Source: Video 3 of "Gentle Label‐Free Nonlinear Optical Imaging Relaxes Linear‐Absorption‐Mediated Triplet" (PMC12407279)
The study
The authors image unlabelled cells and tissues with a scanned near-infrared femtosecond laser, and use time-lapse imaging to study whether and how the illumination itself affects the sample. The same pulses that make the image are also the possible source of any effect.

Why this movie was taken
Chicken breast is tested as a fairly homogeneous tissue model. The sample is fresh supermarket chicken breast, cut with a razor blade and imaged within 24 h, with no dye or label. It is scanned repeatedly on the portable pSLAM microscope (about 1030 nm, 25 mW, several pulses grouped per spot, "bin-10"). Single merged view: green is second-harmonic generation (SHG), cyan is three-photon-excited autofluorescence (3PAF, 417–477 nm), yellow is two-photon-excited autofluorescence (2PAF, 593–643 nm); overlap of the channels looks whitish. About 0.7 frames per second; printed clock runs from 0.0 to 235.2 s. No scale bar in the frames.

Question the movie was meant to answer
Does the signal or appearance of the tissue change during continuous scanning, and if so where, when and in which colours?

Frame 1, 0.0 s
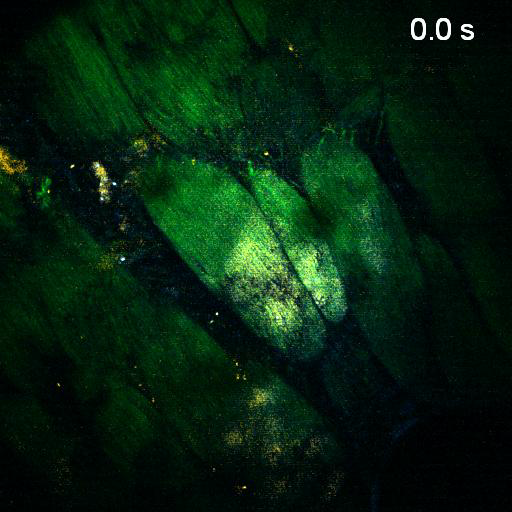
The system is postmortem skeletal muscle. Chicken breast consists mostly of fast, glycolytic fibres, long multinucleate cells packed with myofibrils and bundled by collagen-rich connective tissue. In life, myosin heads pull on actin using ATP. In supermarket meat ATP is largely spent, so the fibres should not contract or repair damage, although proteins, cofactors and some enzymes remain. Ordered myosin thick filaments generate SHG, as does fibrillar collagen. In healthy cells the 3PAF band reports mainly NAD(P)H, but undamaged chicken breast gave almost none in earlier work with a similar microscope (PMC10939229). The longer-wavelength 2PAF may come from flavins, lipofuscin-like material or oxidised, crosslinked protein.

Here, several fibres run obliquely, with SHG filling their interiors and fine lengthwise striations in the upper bundle, so myofibrillar order survives at least in part. The dark seams and wider gaps are probably endomysium, perimysium or separations opened by cutting; the 2PAF-rich grains there have no certain identity.

The tissue is not uniform even at the start: two neighbouring central fibres already carry patches where 2PAF and 3PAF overlap SHG, with weaker 2PAF patches in the fibre below. The 3PAF makes earlier damage likely in the central patches, perhaps from exposure before the clock began, though cutting damage or inherent differences remain possible. Repeated scanning will test whether the pulses alter fluorophores or myosin order, and whether these patches are where change starts.

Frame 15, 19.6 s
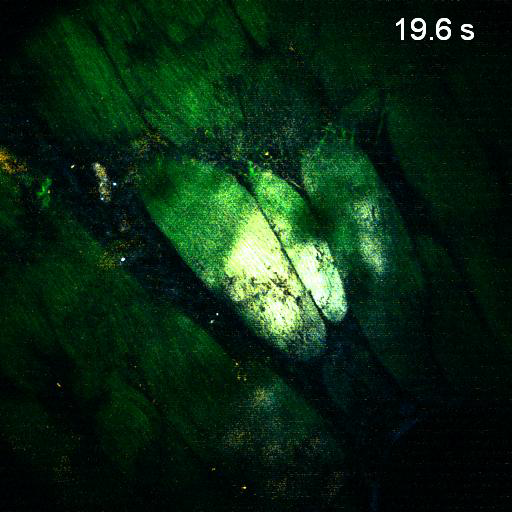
The central muscle fibres are gaining autofluorescence under the scan, most probably because the pulses are making new fluorophores inside them. The patches present at the start brighten steadily, beginning with the first scans, until 2PAF and 3PAF overlap almost to whitish. Extending that early rise backward, some 10–20 s of earlier scanning could account for the initial patches. Dimmer sarcoplasm beside them also rises while the patch edges stay in place, and a weaker patch strengthens in the fibre to the right. The narrow seam between the two brightest fibres stays comparatively dark, placing most of the change in fibre contents rather than connective tissue.

The upper bundle barely changes, while 2PAF fades in several connective-tissue grains and in the lower fibre's patches, as photobleaching would do. These opposite trends argue against a general gain drift. Metabolic NAD(P)H build-up is unlikely in spent muscle and would not readily explain the added 2PAF; oxidised, crosslinked protein, or lipid-peroxide products bound to protein as proposed in other tissues (PMC4208781), are better guesses. The initial patches now look like sites of early damage or high susceptibility. Fibre outlines hold, so there is no visible contraction, and the overlap hides whether myosin SHG has changed there.

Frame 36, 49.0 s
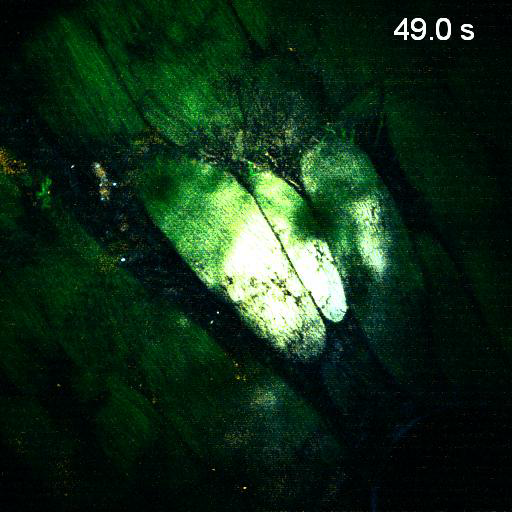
The muscle fibres keep building up autofluorescence, and the change now reaches well beyond the initial patches. The two central fibres' cores have gone from yellowish to nearly white as 3PAF catches up with 2PAF and SHG; they are now close to display saturation, so further gain there cannot be read. Their upper ends brighten gradually too, the right-hand fibre's patch strengthens, and speckled 2PAF and 3PAF emerge in the tissue just above, where the upper bundle meets them.

Patch borders hardly move while dimmer sarcoplasm rises in place, which fits each region reacting at its own rate better than a travelling front. The fixed borders also suggest that the products are bound to fibre proteins rather than diffusing freely. The seam stays darker than the fibres on either side, though it is not free of signal. Many dark specks in the left fibre shrink, perhaps as their surroundings brighten.

The upper bundle keeps its SHG striations with little autofluorescence, so susceptibility, or the dose actually reaching the focus, must differ between fibres. No fibre contracts or ruptures.

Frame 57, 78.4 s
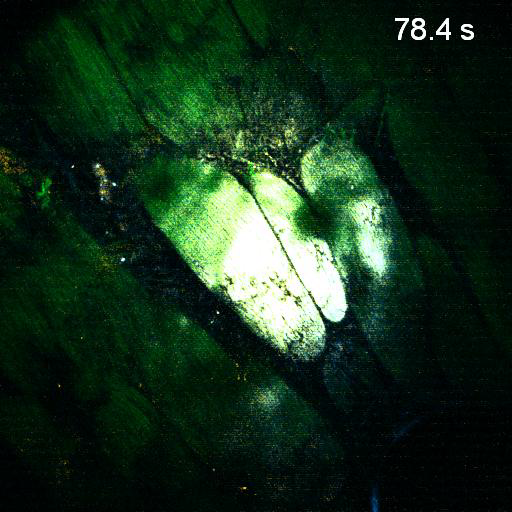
The fibres are still accumulating fluorescent product, and the gain has shifted to regions that lagged earlier. The upper parts of the two central fibres turn from SHG-dominated to pale as 2PAF and 3PAF add to it, and the right-hand fibre's rounded end and patch brighten too. The speckled tissue above them gains mainly 2PAF. This climb is smooth, without a flash or jump, as expected for photochemistry adding up scan by scan. The cores are clipped, so they may or may not have plateaued.

The soft-edged dark area between the central and right-hand fibres stays dark while its surroundings rise. Something overlying may be shading it: a modest loss of light would sharply cut multiphoton damage, although different local composition is also possible.

Beneath the central fibres' tips, 3PAF rises faintly, and a thin strand at the lower edge strengthens; its identity is unclear. The upper bundle keeps its striations, the seam stays dark, and fibre outlines hold, so the damage remains chemical rather than visibly structural.

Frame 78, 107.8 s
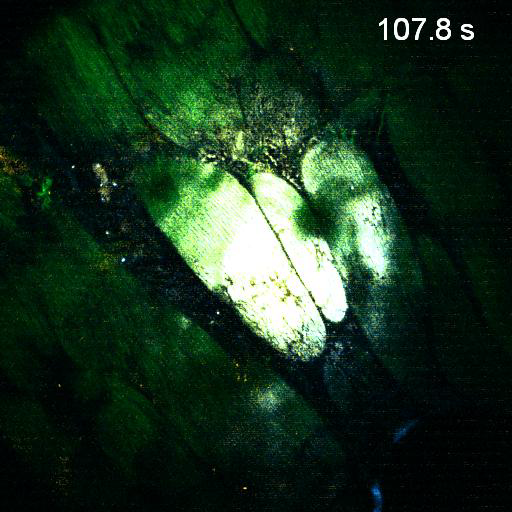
The fibres keep accumulating fluorescent product, with no sign of a tissue-wide plateau. In the central pair, the SHG-dominated upper sarcoplasm pales further, as does the right-hand fibre's rounded end, while 2PAF and 3PAF thicken in the speckled tissue above. Some dark specks in the left fibre now carry 2PAF. They may therefore be slower-reacting spots rather than empty holes, although glow from neighbouring depths could also fill them.

Two newcomers stand out. A short strand near the lower edge, faint before, is now distinct in 3PAF, and its neighbour strengthens too. With little SHG or 2PAF, they do not look like thick collagen bundles; elastic fibres are one guess, and slow focal drift could contribute. In the gap left of the central fibres, a compact body goes from faint to bright in every channel. The two responses differ so much that the photoproduct probably depends on the starting material.

The grains in the left-hand gap, which bleached early, have nearly stopped losing 2PAF, as if their readily bleached fluorophore were spent or new product were offsetting the loss. The seam stays darker than the fibres and the shaded spot persists, and the fibres neither contract nor rupture.

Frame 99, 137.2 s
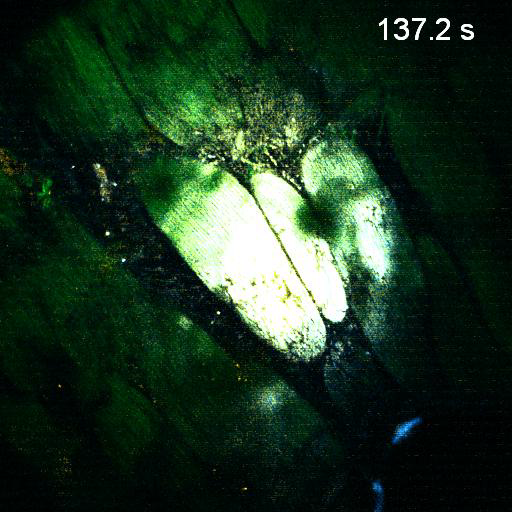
The muscle fibres are still adding fluorescent product, smoothly and without visible saturation outside the clipped cores. Sarcoplasm upstream of the left central fibre's core pales further as 2PAF and 3PAF add to SHG, and its neighbour's upper end is now nearly white. The right-hand fibre's patch broadens as its dimmer margins rise. The speckled tissue above gains mostly 2PAF, so its product mix still differs from the fibres'. The seam between the central fibres, until now only dark against them, takes on a faint 2PAF tinge: its connective tissue may be reacting more slowly, or glow from the bright fibres may be reaching it.

The short strand near the lower edge gains 3PAF strongly, while its neighbour changes shape but stays about equally bright. This divergence weakens the idea of one shared photochemical response. The tissue shifts sideways by less than one image pixel, so lateral drift cannot explain the strand's growth, although a small change of focus could still contribute. The compact body in the left-hand gap keeps enlarging and is now bright in every channel.

The shaded spot still shows SHG but gains little autofluorescence, as expected if less light reaches it. No fibre visibly contracts or ruptures.

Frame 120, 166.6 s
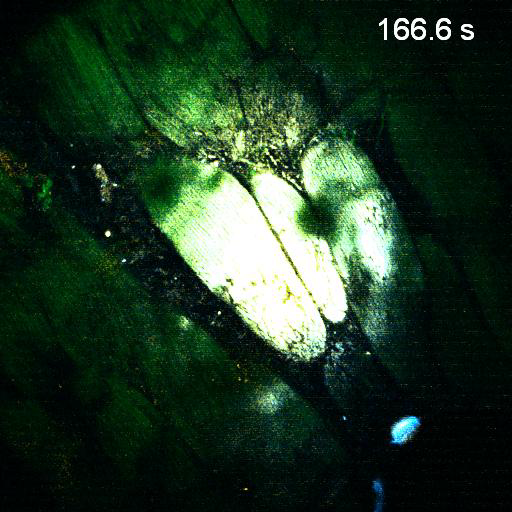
The muscle fibres are still accumulating fluorescent product scan by scan, while a small body near the lower edge follows a different course. In the left central fibre, the last SHG-dominated sarcoplasm upstream of the core pales, and 2PAF-tinted specks within the core are swallowed by clipped signal. The right-hand fibre's patch widens as its margins catch up.

The short strand becomes a broader, compact oval, and its 3PAF is joined by enough signal in the other channels to whiten its centre. Its neighbour barely changes. My elastic-fibre guess now looks weak; a small cell or vessel fragment is possible. The body's width about doubles while its length stays nearly constant, and the tissue around it moves very little, so local swelling is likelier than drift, though a change of focus is not excluded. Autofluorescent specks also appear in the dark tissue nearby; one quickly becomes bright in every channel, as the body in the left-hand gap did earlier.

The seam between the central fibres continues to gain 2PAF, although it remains darker than they are. The central outlines and shaded spot hold, so the fibres show no visible contraction or rupture.

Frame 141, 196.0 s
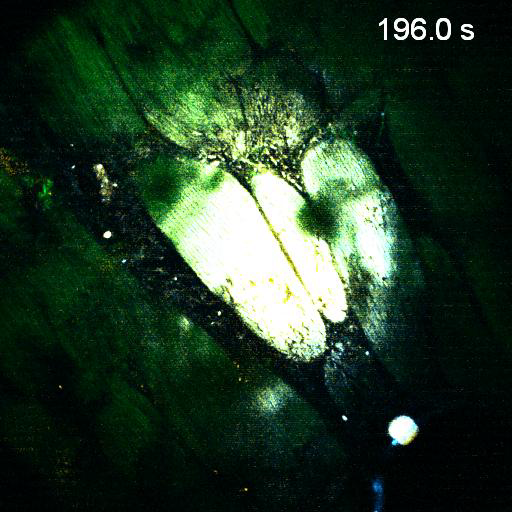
The small body near the lower edge is rounding up while the muscle fibres keep accumulating photoproduct. Over about 20–30 s the body shortens as it widens, going from a 3PAF-rich oval to a near-circular disc bright in all three channels and leaving only a small 3PAF-rich remnant at its base. The firm fibre outlines and nearby marks stay put, so local swelling is likelier than drift. A cell or membrane-bound fragment taking up water after photodamage would round like this, and gas trapped within it is another possibility; its identity is unknown. Signal in every channel probably means broadband emission, so its SHG-band light need not come from ordered protein.

The seam between the central fibres now carries 2PAF along most of its length, the continuation of a slow rise. Within the clipped cores, a few small specks differ from their surroundings: by 196 s one in each central fibre has lost most of its 3PAF but keeps 2PAF, so the damage there may be changing in kind. The right-hand fibre's margins rise further and the shaded spot persists. No fibre contracts or ruptures, so the visible shape change is confined to this one body.

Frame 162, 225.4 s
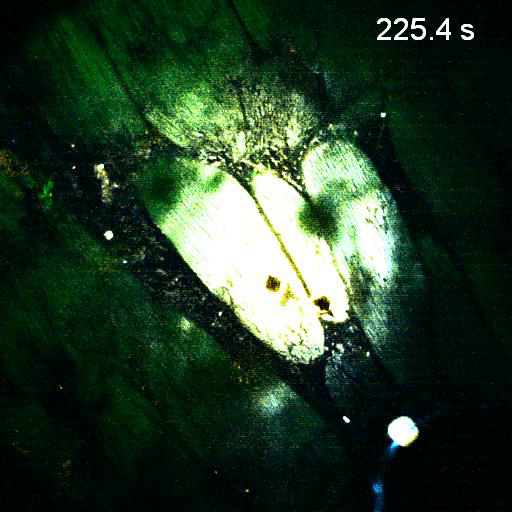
The damage in the two brightest fibres has turned from chemical to structural, with a hole opening in each fibre's most heavily altered region. Both start at small 2PAF-tinted specks already present at 196 s. By about 202 s each is a distinct pit, and both widen quickly for some 10–15 s. The left pit then levels off at about 220 s, while the right one goes on enlarging. 3PAF is lost first and 2PAF persists at the rims. The right centre ends almost without signal, SHG included, so ordered myosin is gone from the focus there; the left centre keeps weak 2PAF. Bleaching alone should not leave such sharp, growing edges. Probably the accumulated product absorbs more light, tipping these spots into local heating, ablation or a trapped gas bubble. In earlier scans of chicken breast, bubbles likewise followed the fluorescence gain (PMC10939229). The right pit nearly reaches the seam, and a slit opens across that fibre's tip, so my "no rupture" no longer holds there.

The rounded body brightens but barely enlarges, so its swelling has slowed. A 3PAF strand now links it to its neighbour, with a fainter trace on the far side, suggesting one thin continuous structure, perhaps a capillary or nerve. Beyond the right-hand fibre, another compact body appears and brightens in every channel. Less altered fibres show no pits.

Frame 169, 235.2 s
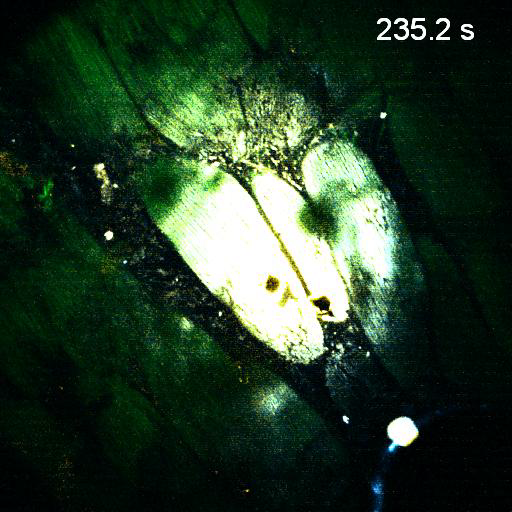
The two pits now diverge, so the structural damage limits itself in one fibre but not in the other. The right pit enlarges by roughly a fifth in about 8 s, sending a point toward the seam, while the slit across that fibre's tip becomes more complete. Continued heating or ablation at its walls, or expanding gas, could drive this. The left pit stops and even contracts slightly as 2PAF creeps in from its rim. That fits a shrinking gas bubble or new product forming on its walls better than continuing ablation, although glow from neighbouring depths could contribute. Gas bubbles left by femtosecond pulses can last tens of seconds when protein coats them (PMC9643501), so the slow time course does not rule gas out. No new pit appears.

The rounded body holds its size, while the strand below it strengthens in 3PAF and a fainter continuation becomes clearer on its other side. This supports a swelling along one thin structure, possibly a capillary or nerve.

Elsewhere the fibres change little in this short interval. Across the movie, damage began as local autofluorescence gain and became structural in the muscle only late, in the most altered fibres; the shaded spot and the distant, SHG-dominated fibres remained comparatively spared.

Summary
Spent chicken muscle keeps ordered myosin, which gives SHG, but has little ATP left for contraction or repair, so chemical changes accumulate. At 0 s, two central fibres already held autofluorescent patches, probably partly damaged before the clock began. By 49 s their cores were near display clipping. Through 137 and 196 s the surrounding sarcoplasm, the right-hand fibre and the near end of the upper bundle rose smoothly in place, each at its own rate. The seam between the central fibres gained 2PAF more slowly. The pulses were probably making oxidised, crosslinked, protein-bound fluorophores, while some connective-tissue grains lost 2PAF early, as in bleaching.

Near the lower edge, a faint strand became strongly 3PAF-positive by 137 s and rounded into a bright disc by 196 s, probably by local swelling. By about 202 s, pits had opened in both central fibres. The left levelled off and shrank slightly; the right was still enlarging at 235 s. Local heating, ablation or trapped gas would fit. No fibre visibly contracted, and the shaded spot and distant fibres changed least.

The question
Yes, the tissue changes during continuous scanning, and the movie shows this clearly. Comparing 0, 49 and 137 s shows 2PAF and 3PAF rising in the earliest patches and then in neighbouring regions, while some grains lose 2PAF. The 196 and 235.2 s frames bracket the late pits and show the rounded body.

The cause is answered only partly by this movie. Gradual, local gain with bleaching elsewhere favours photodamage over a gain drift, but there is no unscanned control or power series. In other work on chicken breast, 3PAF stayed flat at 9 mW, rose at higher power, was followed by bubbles, and spread from centre to edge (PMC10939229). That supports photodamage, and uneven illumination may explain why the strongest gain is near the field centre. Clipping and overlap hide how myosin SHG changes in the cores before the pits, and whether those cores plateau.

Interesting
1. The rounded body lies on a thin 3PAF-positive strand that becomes traceable on both sides by 235 s. It may be a capillary or nerve swelling at one point, or gas trapped inside one. Swelling is moderately likely; identity is uncertain. Endothelial, neural and membrane stains after scanning, with z-stacks, would test this.

2. Neighbouring fibres differ greatly in susceptibility. Fibre type, myoglobin, lipid or residual cofactors could matter, but so could dose: confidence in a biological cause is low. Moving the same fibres across the field, then typing myosin and staining myoglobin, would separate these.

3. Compact bodies appear in the connective-tissue gaps at different times: beside the left central fibre by about 92 s, near the lower edge by about 167 s and beyond the right-hand fibre at about 196 s. Each then brightens in every channel and enlarges, even far from the field centre, so local absorbers are likely. The authors' mouse-kidney movie also shows compact bright spots growing late. They could be interstitial cells, lipid droplets or pigment; identity is uncertain. DNA and lipid stains, with z-stacks before and after scanning, would help.

